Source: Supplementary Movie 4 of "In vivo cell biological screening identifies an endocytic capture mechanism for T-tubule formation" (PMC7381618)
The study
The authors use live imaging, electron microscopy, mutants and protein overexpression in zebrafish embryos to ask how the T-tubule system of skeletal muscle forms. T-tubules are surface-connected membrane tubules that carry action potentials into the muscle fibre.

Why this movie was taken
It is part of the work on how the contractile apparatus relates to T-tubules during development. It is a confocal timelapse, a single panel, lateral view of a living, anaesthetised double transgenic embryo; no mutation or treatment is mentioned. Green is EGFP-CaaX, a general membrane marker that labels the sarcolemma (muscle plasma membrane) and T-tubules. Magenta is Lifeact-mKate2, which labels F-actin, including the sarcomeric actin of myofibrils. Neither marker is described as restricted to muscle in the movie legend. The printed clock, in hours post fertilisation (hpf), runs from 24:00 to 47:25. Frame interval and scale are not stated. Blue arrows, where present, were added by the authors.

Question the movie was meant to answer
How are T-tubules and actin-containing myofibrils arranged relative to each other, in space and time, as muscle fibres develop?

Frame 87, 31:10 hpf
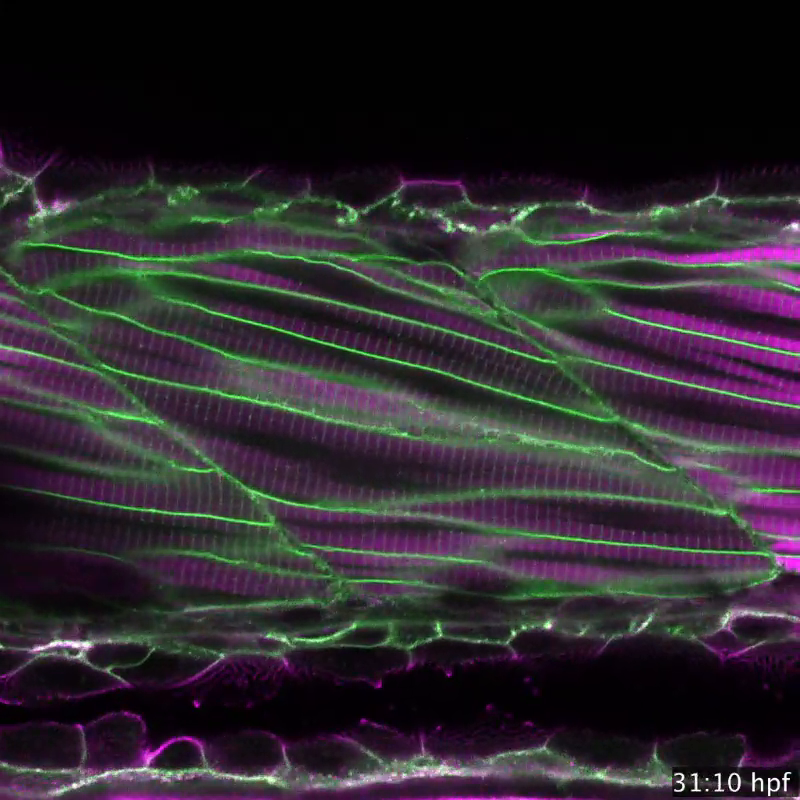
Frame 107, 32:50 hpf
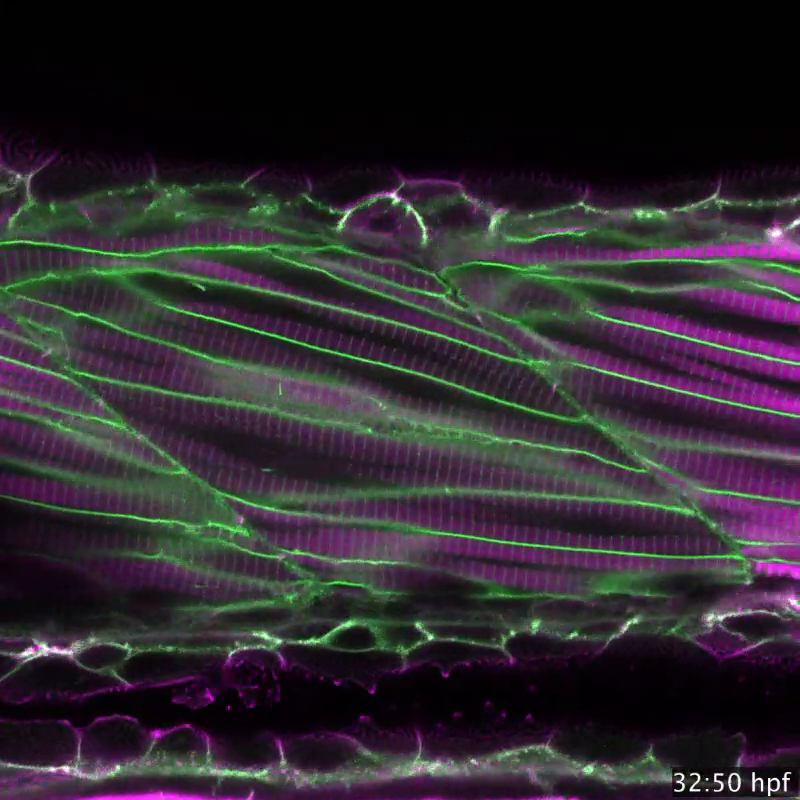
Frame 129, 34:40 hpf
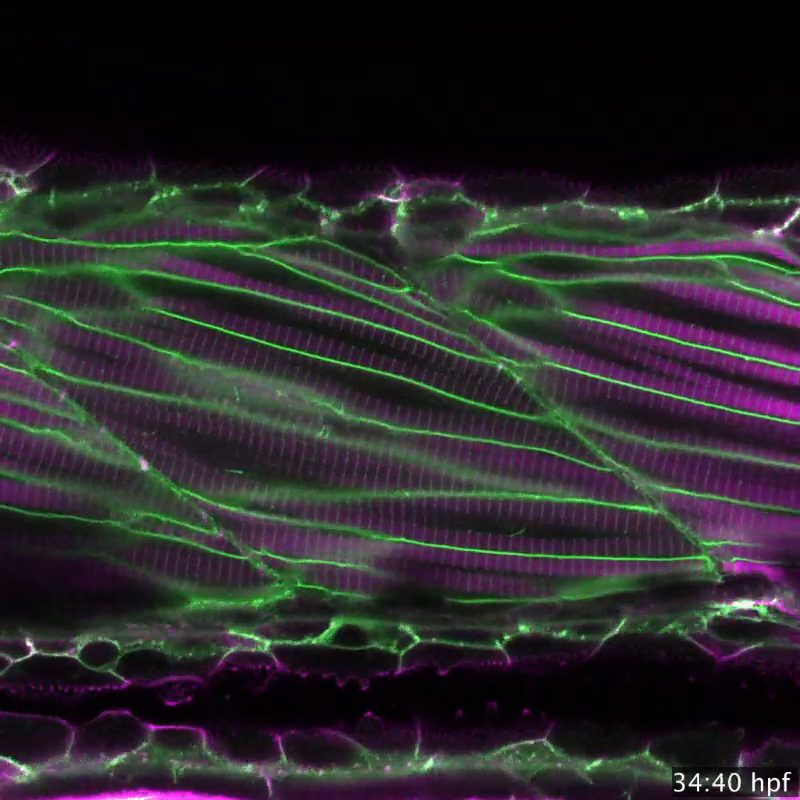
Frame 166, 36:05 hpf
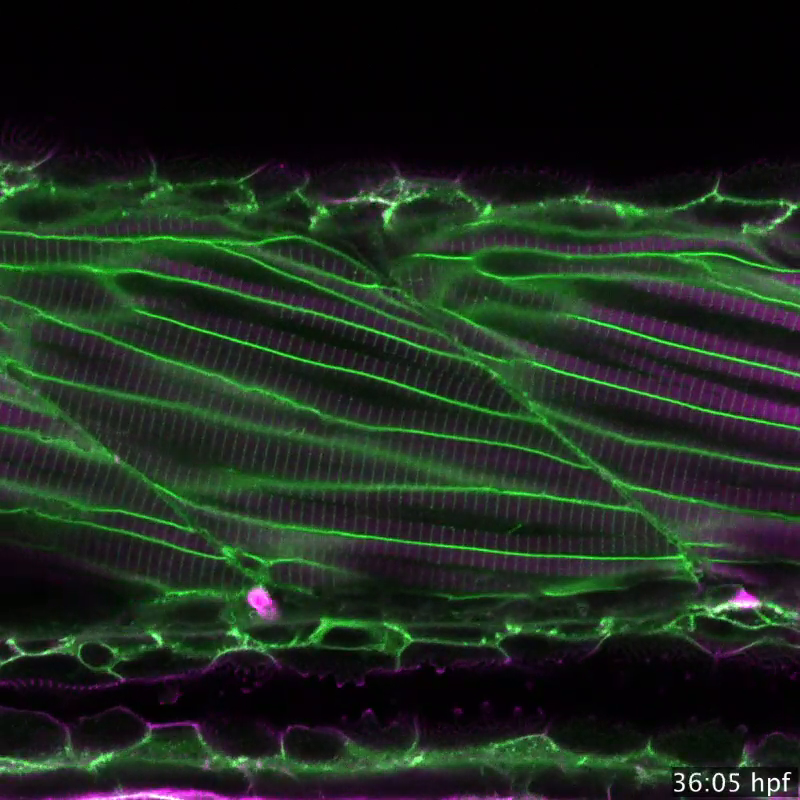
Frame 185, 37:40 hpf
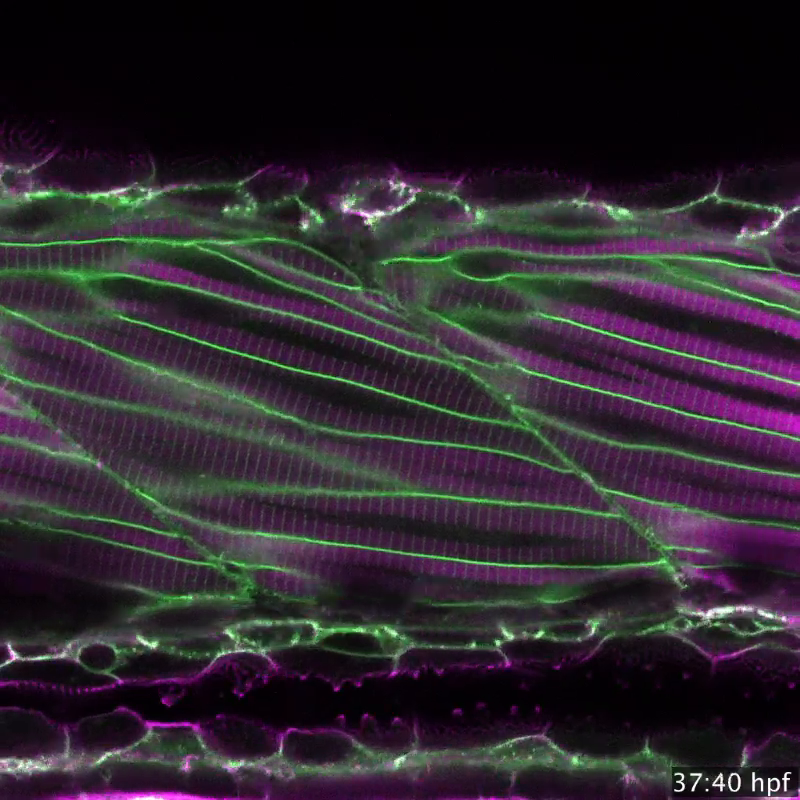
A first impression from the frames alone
Lengthwise and curved membrane rods inside fibre cores, outside the transverse tubule array. Seen: a short EGFP-CaaX rod lies along the fibre axis in an actin-poor core from about 31:25 hpf. A curved or oblique rod in the next fibre is clear from about 34:05 and bright near 36:00, and is gone by about 36:20. Neither visibly joins a transverse tubule. Known: developing T-tubule systems can include longitudinal and endocytic membrane elements. Inference: these could be endocytic carriers or macropinosome-derived tubules, membrane stores for the array, longitudinal tubule precursors, or a fine cell process cut in section. They are the clearest internal membrane not tied to myofibrils.

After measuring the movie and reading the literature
Membrane rods inside developing muscle fibres
Short bright membrane rods, two in this movie and seven more in two companion movies, sit off the regular transverse tubule grid inside young zebrafish muscle fibres, three of them for three hours or more, but what they are made from and what they do is untested.

What could not be tested comes first: there is no z-stack, no marker on any rod, no tracer in this movie, and no call left to look at the remaining figures. The rods' identity and function are therefore inferred.

In growing zebrafish muscle fibres the T-tubules form evenly spaced cross-bars. The first reader saw two membrane rods outside this grid, in fibre cores. Both are there. Registered to its fibre, the first is followed from frame 88 to 158 and the second from 112 to 168: about 4 h and 3 h once the frozen frames 139-157 are removed. Two details need correcting. The second rod appears about 50 min earlier than stated, and one of its ends meets or overlaps a tubule tip, so isolation from the array holds for one of two rods. Its loss coincides with a change in the optical section and is probably focus.

Similar rods occur in two of three companion movies: five in Movie 2 and two in Movie 5. Movie 1 was not examined closely enough to count. Across the two 5-min movies, three of seven rods stay in view for 3 h or more; the others were seen for less. One of nine opens into an inverted V, and one has a flared end beside a round body.

Movie 5 carries an injected tracer that marks the outside of the cell. Rod A has a tracer ratio near that of the T-tubules and above a membrane-only dot, and a tracer-filled vesicle sits at its end. The support is weak. The spread is wide, the dot was measured only early, and colour compression leaks between channels. The numbers for rod B fell mainly on the sarcolemma and are withdrawn. By eye it carries tracer until about frame 34, then the tracer is no longer clear though the membrane signal remains. A third element, joined to the surface, had little tracer until a vesicle arrived, which shows that the ratio does not report surface connection.

The best account is still an off-grid tubule of the forming T-tubule and endocytic system, with a closed endosomal tubule next. A neighbouring process, a cilium or an artefact is less likely.

The source paper, the only one opened, reports longitudinal elements, early unstructured tubules and possible vesicle contact. It pictures rods in Fig. 4c and apparently Fig. 5g without comment. What is left is that some last for hours: a new case of a known kind, of modest interest. Volumetric imaging with tracer and BIN1, caveolar and endosomal markers would decide.

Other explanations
1. Closed endosome or macropinosome-derived tubule (about 25%). For: tracer vesicle at the end of rod A (1 of 2 Movie 5 rods); no rod was seen to open at the surface. Against: no endosomal marker; rods last for hours in 3 of 7. Not separable from the best explanation with one plane.
2. Neighbouring cell process or sarcolemmal fold cut in section (about 8%). For: single plane; no z-stack. Against: dark fibre core on both sides, pivoting without matching sarcolemma movement by eye, recurrence in three recordings.
3. Primary cilium or other rigid organelle (about 5%). For: rod shape, hours of persistence, flared end beside a round body in 1 Movie 2 rod. Against: the inverted V (1 of 9), tubule contact (1 of 2). No ciliary marker.
4. Compression, splice or noise artefact (under 2%). Against: present over many non-duplicate frames and in three recordings.

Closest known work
Nearest and only paper opened: PMC7381618 (source). Same: rods pictured (Fig. 4c, apparently 5g), longitudinal elements and tracer entry reported. Left as new: rods followed individually, 3 of 7 for 3 h or more.
Abstracts only, not opened: PMC10281672 (search 32), caveolae/Bin1 rings from which tubes emerge, at the surface; PMC4556691 (search 39), ectopic T-tubules and BIN1 aggregates with reduced EHD1 in mice; PMC8203412 (search 27), Rab10 tubules from premacropinosomes in macrophages; PMC12238821 (search 27), zebrafish T-tubule pH reporter. None of these abstracts describes such rods; their full texts are untested. The source Introduction cites mouse T-tubules starting as longitudinal elements.

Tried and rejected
Rod B numbers withdrawn: in a check, seven of eight sampled peaks lie at y 79-84, on the sarcolemma, not on the rod; the large areas in a check and the tight 1.07-1.14 range in a check suggest the same. The near-1 correlations for rod B therefore do not show tracer in it.
Rod A correlation is 0.9 or above in 20 of 33 sampled frames (range 0.65-0.97), but its box includes tubules, so it is not rod-specific.
Rod C (Movie 5) is a transverse element hanging from the sarcolemma and is not counted as an off-grid rod. Its tip ratio was low (0.28-0.34) although it looks joined to the surface, then 0.80 (0.53-3.94) when a tracer-bright vesicle reached it. This speaks against reading the ratio as surface connection. Its integrated ratio of about 1.0 included sarcolemma.
Automatic rod survey of Movie 2 caught mostly sarcolemma and ladder rungs; 5 rods were picked by eye from thumbnails, so there is no rate. Movie 2 spacing by autocorrelation failed. Turnover from disappearance was rejected because a Movie 2 rod defocuses and returns. Searches 27, 31-33, 39, 40 found no such rods in abstracts.

